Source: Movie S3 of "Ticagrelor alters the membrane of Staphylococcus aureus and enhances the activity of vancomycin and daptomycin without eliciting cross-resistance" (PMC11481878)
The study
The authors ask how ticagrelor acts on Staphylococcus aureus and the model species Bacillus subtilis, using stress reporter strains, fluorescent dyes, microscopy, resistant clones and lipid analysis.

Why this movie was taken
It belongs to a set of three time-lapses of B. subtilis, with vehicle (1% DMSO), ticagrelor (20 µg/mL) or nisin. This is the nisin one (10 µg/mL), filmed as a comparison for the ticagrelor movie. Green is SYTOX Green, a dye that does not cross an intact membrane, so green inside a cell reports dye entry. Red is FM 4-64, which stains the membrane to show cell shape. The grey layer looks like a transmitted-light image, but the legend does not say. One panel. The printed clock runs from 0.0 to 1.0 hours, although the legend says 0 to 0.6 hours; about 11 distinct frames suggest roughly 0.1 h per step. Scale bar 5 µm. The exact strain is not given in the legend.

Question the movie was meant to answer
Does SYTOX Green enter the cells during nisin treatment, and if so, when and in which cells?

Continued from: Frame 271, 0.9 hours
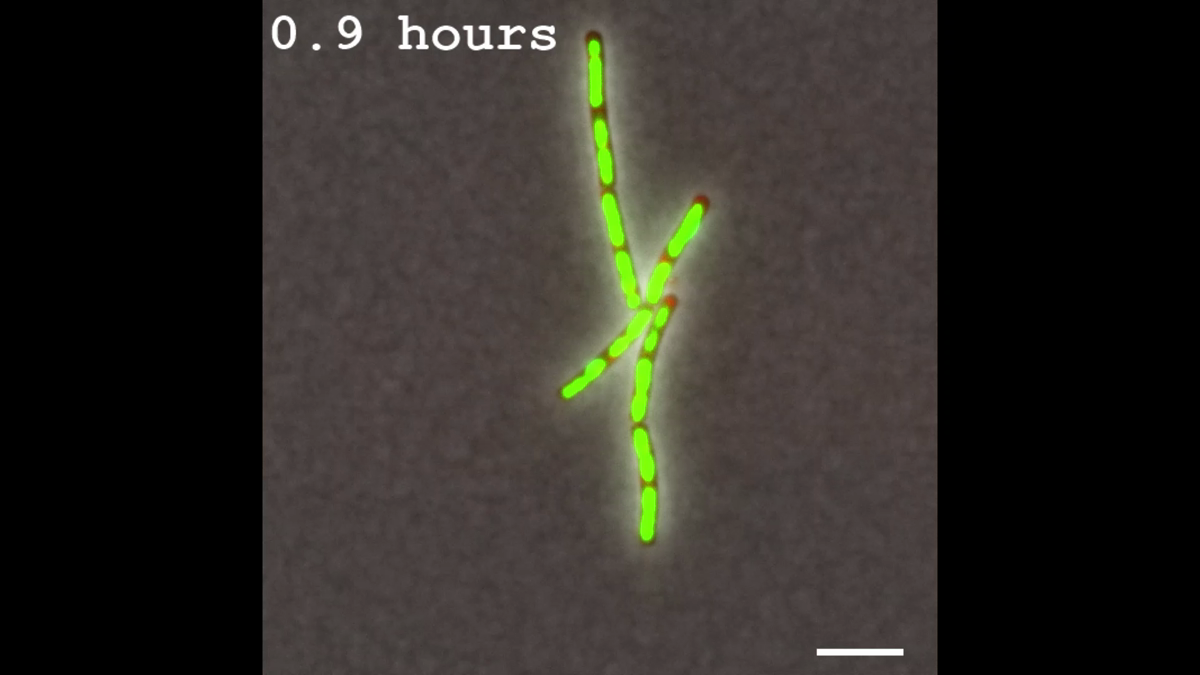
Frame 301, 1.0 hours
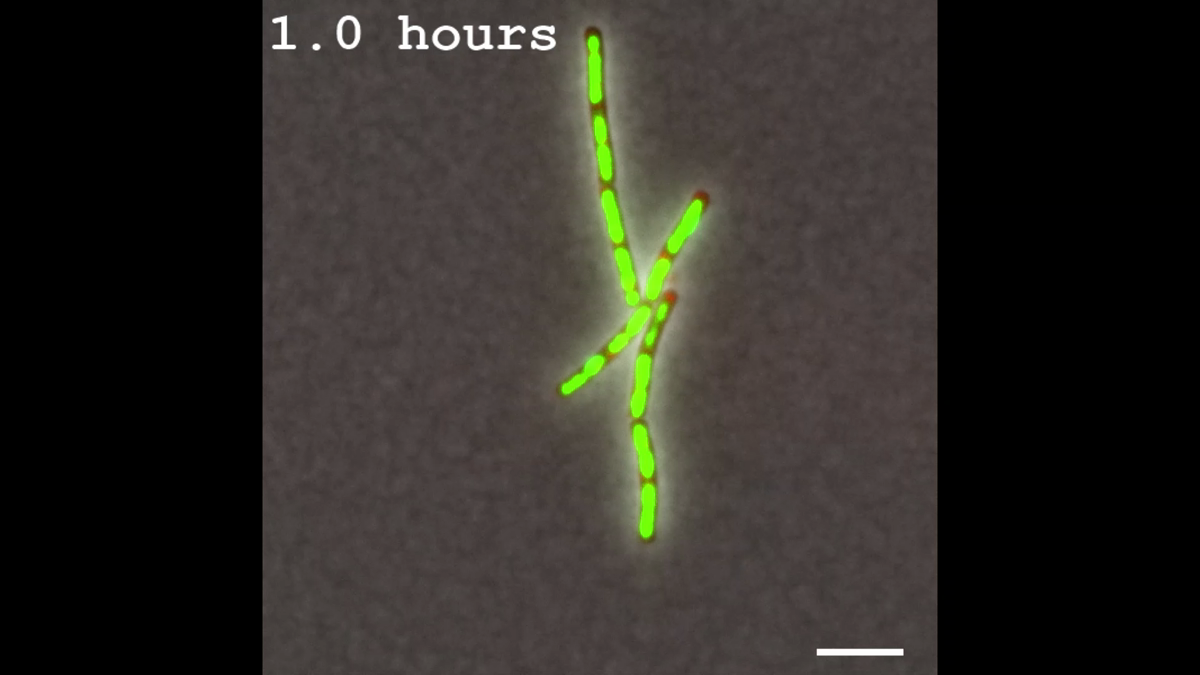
The permeabilised cells end the movie as intact, chained rods whose extension is barely measurable: the central and lower chains are at most about 1% longer, and the longest is essentially unchanged.

SYTOX still marks DNA in every compartment, but its decline is uneven. In the lower chain's end cell beside the other chains, the two small bodies have shrunk by about two-fifths in area and separated fully, while most neighbours remain broadly saturated and the glow around the chains is unchanged. That cell probably holds less dye or less DNA, so its signal falls below saturation sooner. No clear FM 4-64 band separates the two bodies, so they are probably sister nucleoids in one cell. The free end cell of the central chain, another early-stained one, has also slimmed, especially toward its pole. The rounded polar patch of the longest chain's end cell at the contact point stays joined to its main body by a narrow neck.

Overall, nisin-treated cells admitted dye almost synchronously by 0.1 hours, after a few earlier entries, and none visibly lysed over the following 0.9 hours. Bleaching, dye loss and DNA compaction remain unresolved, as does viability.

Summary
*B. subtilis* rods rely on the cytoplasmic membrane to hold ion gradients and exclude SYTOX, while the peptidoglycan wall bears turgor. In other work, nisin binds lipid II, blocking wall synthesis and forming pores. At 0.0 h, both end compartments of the lower chain were strongly stained and one end of the central chain moderately, while the others carried only a faint, nucleoid-like signal. By 0.1 h every compartment stained intensely, so the barrier failed across the group within about six minutes. FM 4-64 then filled the rods instead of edging them. Dye kept accumulating until about 0.3 h, judged from the unsaturated glow around the chains, and stayed on nucleoid-like bodies to 1.0 h.

From 0.4 h the stained bodies drew back from septa and several slimmed or became lobed. The glow did not fall until after 0.5 h and then by only about a tenth, so redistribution or compaction probably came first, with slight dye loss or bleaching later. The chains lengthened throughout, by about 19–20% in total, roughly two-thirds of it by 0.4 h and then by creeping; vehicle cells gained nearly that much in each early 0.1 h step. Rods stayed phase-dark without visible lysis. Permeabilisation was therefore uncoupled from wall rupture for about an hour; viability was not measured.

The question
Yes, SYTOX enters cells during nisin treatment, eventually in every visible compartment. The 0.0 h frame shows three end compartments already positive; the 0.1 h frame shows all of them strongly stained, and the 0.3–1.0 h frames show the stain retained.

The movie answers "whether" and "which cells" clearly, for these three chains. It answers "when" only partly: most entry begins between 0.0 and 0.1 h, but the step is too coarse to order the cells, saturation hides the amount of dye in each, and the time of nisin addition is not given. The early positives may predate nisin. The vehicle movie shows growing cells with no SYTOX entry through 1.0 h, which supports nisin as the cause; with ticagrelor, entry is later, from about 0.2 h, and uneven between cells. Pores are inferred.

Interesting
1. Chains kept lengthening after dye entry, several-fold more slowly than vehicle cells. I am fairly sure of the extension but unsure of its cause: residual wall synthesis under remaining turgor, or autolytic loosening. The size of single steps is less sure, because the clock is rounded and vehicle cells also jump at 0.4 h. Fluorescent D-amino acid labelling, autolysin mutants and a membrane-potential dye could separate these.

2. The lower chain's end cell beside the other chains stained early, yet finished with the smallest, most separated DNA bodies, and its pole kept strong FM 4-64 signal. It may have been damaged first and lost DNA or dye. The central chain's early-stained end cell also slimmed, more mildly, but the lower chain's other early-stained end cell did not. Confidence is low, with three cells. Unsaturated SYTOX imaging with a nucleoid-protein fusion, in many cells, would test this.

3. Strong early entry was confined to chain-end compartments; vehicle and ticagrelor cells show none at 0.0 h. Old poles or exposed ends might be more vulnerable, or these cells were damaged in handling. Confidence is low, with three compartments. Imaging every few seconds from before nisin addition, while tracking pole age, with vehicle controls, would test this.

